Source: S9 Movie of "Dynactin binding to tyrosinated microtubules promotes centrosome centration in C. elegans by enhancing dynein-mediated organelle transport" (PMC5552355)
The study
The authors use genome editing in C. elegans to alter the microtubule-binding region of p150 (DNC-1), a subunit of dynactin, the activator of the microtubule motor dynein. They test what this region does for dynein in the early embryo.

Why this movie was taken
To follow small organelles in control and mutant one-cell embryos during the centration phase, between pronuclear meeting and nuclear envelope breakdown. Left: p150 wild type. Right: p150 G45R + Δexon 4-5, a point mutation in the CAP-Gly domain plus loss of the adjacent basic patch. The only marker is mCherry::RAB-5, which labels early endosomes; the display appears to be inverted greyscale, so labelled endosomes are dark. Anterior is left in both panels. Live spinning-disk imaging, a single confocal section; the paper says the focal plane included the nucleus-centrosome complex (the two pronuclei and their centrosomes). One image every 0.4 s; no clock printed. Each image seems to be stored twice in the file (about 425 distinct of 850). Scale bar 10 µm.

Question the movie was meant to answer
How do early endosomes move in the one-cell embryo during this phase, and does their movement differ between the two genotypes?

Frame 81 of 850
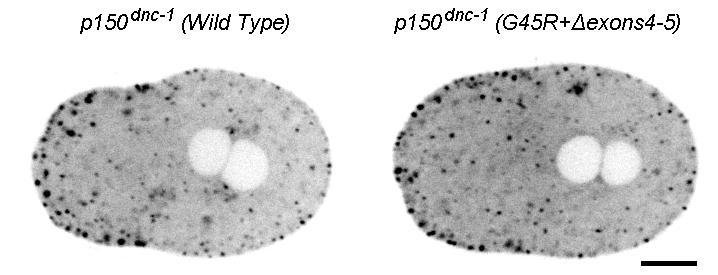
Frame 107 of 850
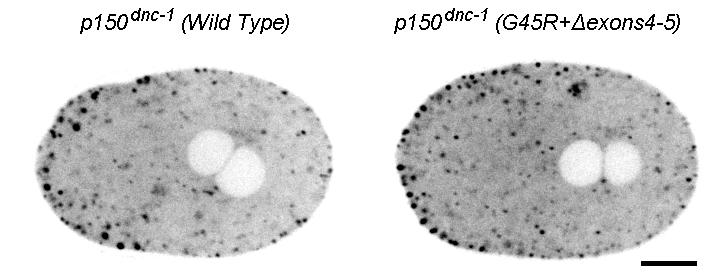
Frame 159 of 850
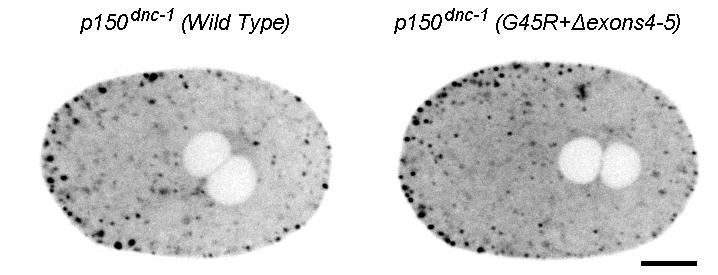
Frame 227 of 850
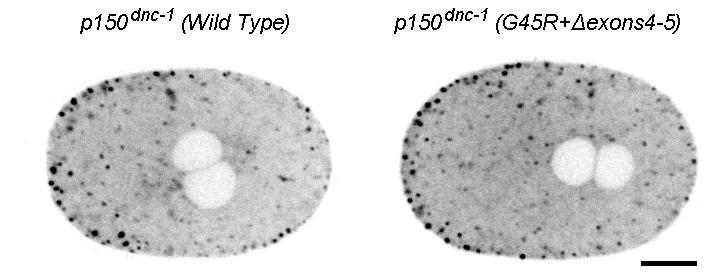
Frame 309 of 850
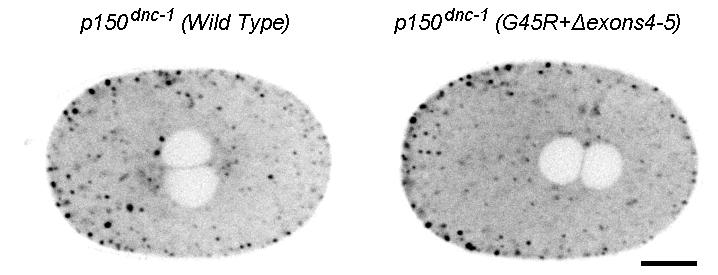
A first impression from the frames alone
RAB-5 streaks look too long to be motion blur, so endosomes may stretch into tubules or travel as trains. Seen: single images hold streaks of very roughly 3-4 µm by the scale bar. Between frames 243 and 291, a compact body beneath the anterior cortex becomes a beaded row pointing inward, then is compact again farther inward. At frame 824 a bright head trails a fainter tail. Known: one image is taken every 0.4 s, so blur at 1-2 µm/s cannot exceed about 0.8 µm. Inference: my notes read some streaks as blur, but their length needs bursts of about 7-10 µm/s, real membrane elongation, or several tethered endosomes pulled one after another. Stretching by motors against a tether would make 'runs' partly a change of shape.

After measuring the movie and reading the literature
Most fast endosome streaks reflect averaged movie frames
Most fast-moving endosome streaks in the wild-type embryo fit compact endosomes smeared because each displayed picture is a running average of about three stored pictures, so the movie gives no good evidence for stretched membrane or trains.

What speaks against a simple answer comes first. Of 37 long, fast wild-type events, 10 do not shorten below 2.2 um when the display's averaging is undone, and 3 cannot be measured; in the mutant 7 of 16 do not. Many of these are probably merged neighbours, but I did not resolve each. I therefore claim the explanation for the named fast streaks and for most wild-type events, not for all.

The streaks are in the pixels. The question is whether an endosome has that shape. Camera noise should be independent between images. Here it is not: in both embryos and inside a nucleus it saturates at a lag of three stored images, the mark of a three-image running average. Three of three other movies show the same mark at four. The Methods passages returned do not mention it.

A moving spot in such an average looks like a rod whose length follows its speed. In three of three usable kymographs each departure occurs where the object arrived three images earlier. This lag is best in 28 of 37 long wild-type events and is never 1 or 2, but in only 8 of 16 mutant ones. In simulation the lag test rejects 3.2 um rods but not 2.2 um rods. In wild type, elongation follows two thirds of the squared step at 2-6 pixels; the mutant agrees to 4 pixels and then fails, probably through mis-linking. The pooled wild-type ratio, with small steps, is 0.54 rather than 0.67.

Undoing the average turns the streaks at frames 145-149, 267 and 829 into bodies of 1.2-1.7 um, near the 1.2-1.4 um of resting endosomes, while simulated 2.2 um rods stay near 2 um. Frame 219 keeps 2.2-3.0 um while moving as much as 2 um per image, yet starts and ends compact. At frame 509 the posterior object is two spots and the anterior cloud is unresolved.

Most long objects do not move at all, 2113 of 2297. Averaging does not explain them; 393 of 400 sampled have several peaks and 295 lie near the cortex, so touching neighbours are likely. The frame 243-291 story joins two objects.

No 7-10 um/s burst is needed: the fastest step is about 2.5 um/s if stored images are 0.8 s apart, which is inferred. Fig 6B reports about 2.2 um/s. Fig 6A appears to show this embryo, with the frame 145 endosome tracked as one particle. Individual endosome runs and irregular bodies were described in 2007. What remains is a caution: endosome shape should not be read from this averaged movie. Cause at the level of motors is untested.

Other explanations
1. Motor-driven stretching into 3-4 um tubules: predicts length independent of step and persistent after de-averaging. Against: checks. About 4% for the named streaks. Elongation of 1-2 um in some of the 10 unshortened WT events is not excluded.
2. Trains of tethered endosomes: predicts several arrivals and several resting spots. Against: one arrival and one departure in 3 of 3 usable kymographs, one compact spot before (f139, f211, f259) and one body after (f229, f271). About 3%. At f509 the posterior object resolves into two neighbouring spots; the anterior cloud stays unresolved and undecided.
3. Single-exposure blur at 7-10 um/s: not needed. About 1%.
4. Codec ghosting alone: would not give a sharp lag of 3 here and 4 in three other movies. About 1%.
5. Long, unmoving objects and the slow f243-291 body: clusters of neighbours (about 80%) against single irregular endosomes (about 20%); clipping, resolution and one focal plane prevent a decision.

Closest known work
Nearest opened: PMC1876258 (Andrews and Ahringer 2007): GFP::EEA-1(FYVE*2) puncta at 0.2 um/s, some running straight to the centrosome at 1.3 um/s as individual endosomes; irregular larger EEA-1 bodies, single or aggregated, in meiotic embryos. Same: compact runs, unresolved larger bodies. Differs: marker, and stage for the irregular bodies. Nothing biological is left as new here; what is added is a display caution.
PMC5552355 (opened, source): same runs, no mention of streaks.
PMC6163544 (opened, passages only): describes early endosomes as vesicles and elongated tubules of 60-400 nm; RAB5 motility in human cells.
PMC4021352 (abstract only): motors shape endosomes and transport carriers in mammalian cells. PMC13677949 (abstract only): motion blur in fluorescence microscopy.

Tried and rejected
Elongated objects regardless of motion: mostly static, multi-peaked and near the cortex. Pooled slope with small steps: WT 0.54 misses 0.67. f823 kymograph missed its object; de-averaged images used instead. Simulated 1.08 um steps broke into beads at threshold for zero length, and 3.2 um rods broke up in noise. Pronuclear clock failed because segmentation touched the embryo edge. Lag test found weak against 2.2 um rods. Automated event list contains merges and mis-links, and was not hand-cleaned. Even file frames are not available.

